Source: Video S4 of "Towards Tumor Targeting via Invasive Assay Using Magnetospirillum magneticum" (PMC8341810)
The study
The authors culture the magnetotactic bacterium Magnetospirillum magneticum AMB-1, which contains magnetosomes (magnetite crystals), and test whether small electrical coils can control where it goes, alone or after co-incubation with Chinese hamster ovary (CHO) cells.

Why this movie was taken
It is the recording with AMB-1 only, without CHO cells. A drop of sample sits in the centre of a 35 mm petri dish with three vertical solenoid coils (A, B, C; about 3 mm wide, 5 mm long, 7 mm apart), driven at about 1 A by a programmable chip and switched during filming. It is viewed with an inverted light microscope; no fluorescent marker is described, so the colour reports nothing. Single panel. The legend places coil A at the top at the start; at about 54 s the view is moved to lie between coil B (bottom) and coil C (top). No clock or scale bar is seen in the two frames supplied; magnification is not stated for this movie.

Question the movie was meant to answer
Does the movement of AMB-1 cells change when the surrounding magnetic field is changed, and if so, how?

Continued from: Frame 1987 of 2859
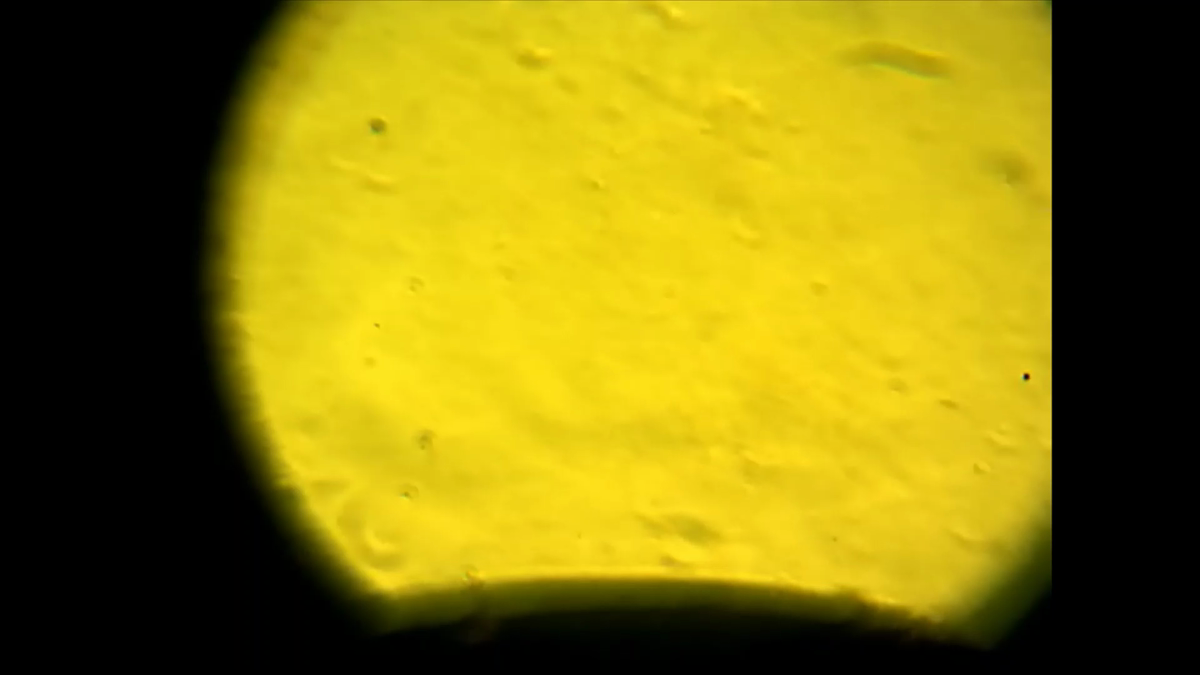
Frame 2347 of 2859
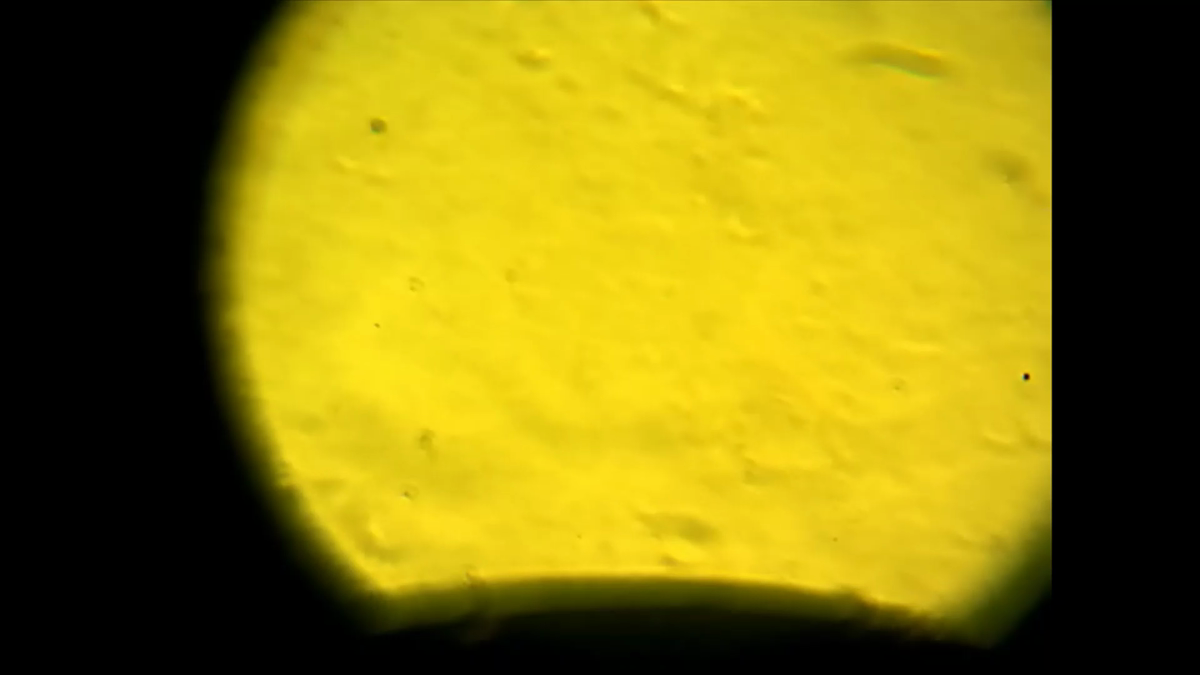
The particles in the AMB-1 drop change course: the convergence in front of coil B breaks up and is replaced by travel away from coil B. At about 68 to 72 s, particles in the far half that had been moving toward coil B or across its face swing round along smooth arcs. One followed throughout turns from parallel to the coil's face to nearly straight away from it over about 3.5 s, without stopping. Others near one corner of the coil still slide sideways or slightly toward it meanwhile, so the change does not reach every place at once. By about 74 s every particle that could be followed recedes from coil B, at nearly twice the earlier pace, though only a few are sharp enough to follow.

This is the clearest change of direction in the recording, and it falls close to the legend's switching-off of coil B at 72 s with coil C still on. It matches the direction the authors report. However, the turn is under way a second or two before that stated time, which may be loose timing or a current that was already changing. Broad arcs lasting seconds would fit carriage by a changing flow; cells turning under a magnetic torque would also curve. Cell bodies are unseen, so the cause is open.

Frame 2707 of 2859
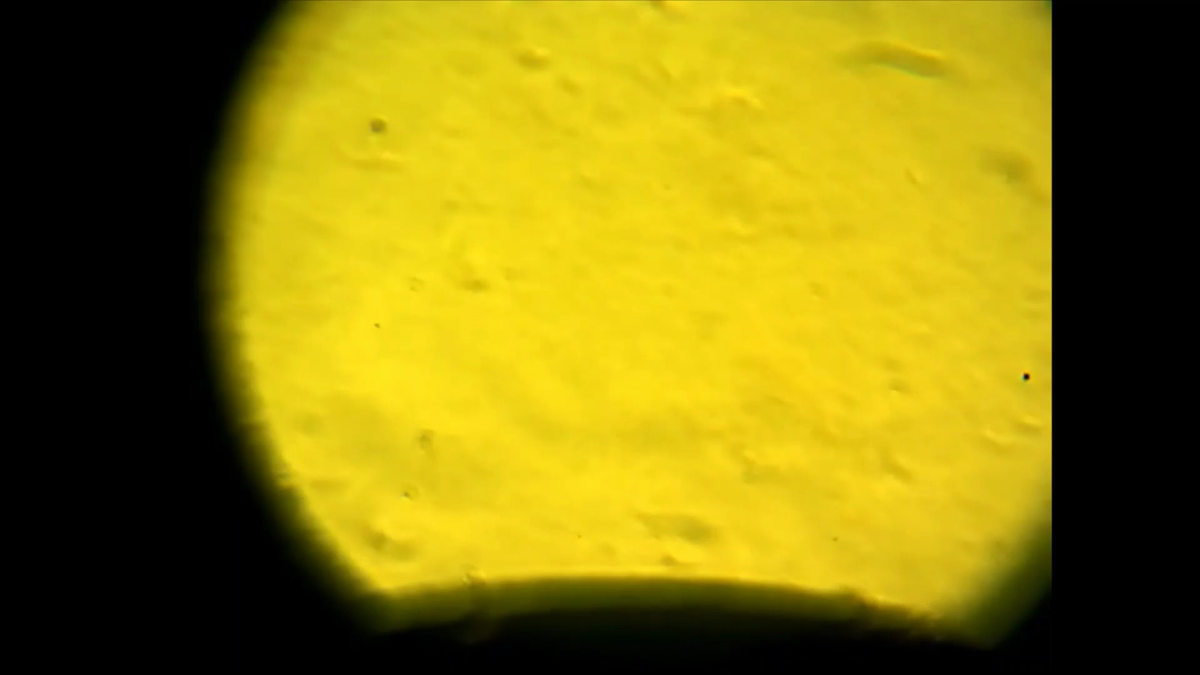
The particles in the AMB-1 drop now travel together away from coil B, toward where coil C should lie. Of those that can be followed, 29 of 31 recede from coil B. In the later part of the interval, those on either flank slant inward, so their paths draw together toward a point at or beyond the far edge of the view. The exceptions are near coil B, where a few slide along its face. Nothing collects at coil B.

The most conspicuous is a blurred dark speck that starts near one corner of the coil and advances steadily with its neighbours. At very roughly 50 to 60 µm per second and some 25 to 30 µm across, judged from the coils' curvature, it is at or above the usual pace of AMB-1 in other work (44 ± 14 µm per second, PMC11293504) and too large for one cell, so it is probably a carried clump or debris. Fine specks run in the same direction beside it.

By the legend, coil B has been off since 72 s, and coil C had been switched on earlier. Paths drawing together toward that side would fit attraction to coil C, swimming along field lines that gather there, or a current drawn that way. The movement is population-wide and follows the change of coils, but nothing here separates these causes.

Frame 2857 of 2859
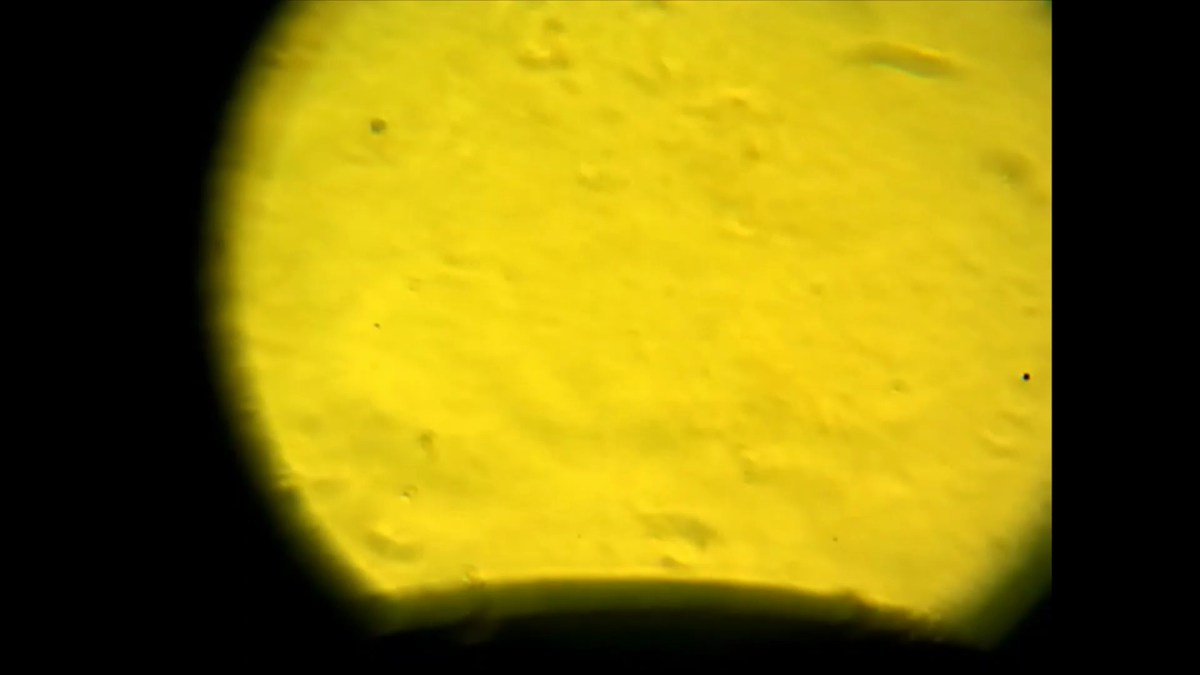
The particles in the AMB-1 drop continue to travel away from coil B, and all 21 that could be followed do so. Paths on the two flanks still slant inward and draw together toward where coil C should lie, while coil B's edge and the fixed marks hold still. The dark speck already under way crosses much of the fluid along a smooth, slightly oblique path and ends among fixed marks at the far side of the view. Its pace stays nearly even, at very roughly 50 to 60 µm per second, and does not build up as it nears that side.

Steady travel does not suit a strong pull toward coil C, which should strengthen with approach, although coil C may be too far off for this to show. A current carrying clumps, or motile groups swimming at constant speed along field lines, would fit better. The speck is tens of micrometres wide, so a clump or debris rather than a single bacterium. No band forms at coil B.

Overall, the drop shows population-wide transport whose direction differs with the coils in use, but with cell bodies unseen and no non-magnetic particles for comparison, it does not establish that the field steered AMB-1.

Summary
AMB-1 carries a chain of magnetite-filled magnetosomes. From other work, a field's torque turns the cell while flagella drive it; a steep gradient can also pull magnetic clumps directly. Times assume about 30 frames per second, matching the site change near 54 s; coil states are from the authors' legend.

Beside coil A (on), suspended particles streamed coilward from the start until 54 s: over 90% of those that could be followed early, and all of them from about 24 s. They moved at roughly 25 to 40 µm per second if the coil is 3 mm wide, while grains and clumps on the dish stayed still. Their common slant swung from one side of straight-in to the other. A patch of stationary grains came into view, mainly through refocusing, perhaps with some settling. Nothing piled up at the rim.

Between coils B and C, particles first converged on a zone in front of coil B (about 54 to 68 s). At about 68 to 72 s they curved round, and from about 74 s to the end nearly all travelled away from coil B, drawing together toward coil C's side. Individual bacteria were never resolved.

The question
Movement of suspended material does change during the recording, but the movie only partly links this to the field. The match is good for coil A on (coilward) and for coil B off at 72 s (travel away from B). It is poorer at 54 to 59 s, when only coil B was on: the far half moved toward B, yet most particles that could be followed close to B moved away. Switching on coil C at 59 s made no clear difference, and the later turn began a second or two before 72 s. The recording has no coil-off stretch; in Video S3, with CHO cells present, four loose aggregates that could be followed shared a drift even in the opening seconds when the legend has the coils off. The pace fits AMB-1 swimming (44 ± 14 µm per second, PMC11293504), but clumps and fine specks move alike, as in a current. Magnetic steering is neither demonstrated nor excluded.

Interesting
1. Particles were no faster near coil A than farther away, and most slowed slightly (frames 1 to 1621). This argues against pull up the field gradient and leaves swimming or flow. Confidence in the measurement is moderate, in the cause low. Add non-magnetic beads and killed cells, and log current and temperature.

2. The coilward heading swung while coil A stayed on (frames 1 to 1549). A changing current, or direction that differs with depth as focus moved, could explain it. Confidence in the swing is good, in its cause low. Track particles in three dimensions at fixed focus.

3. Particles turned along arcs lasting seconds, close to but slightly before coil B was switched off (frames 2050 to 2220). This could be a response to the field with loose timing, or a flow already rearranging. Confidence in the turn is good, in its cause low. Record the switching signal in the image, repeat in varied order, and resolve cell bodies.

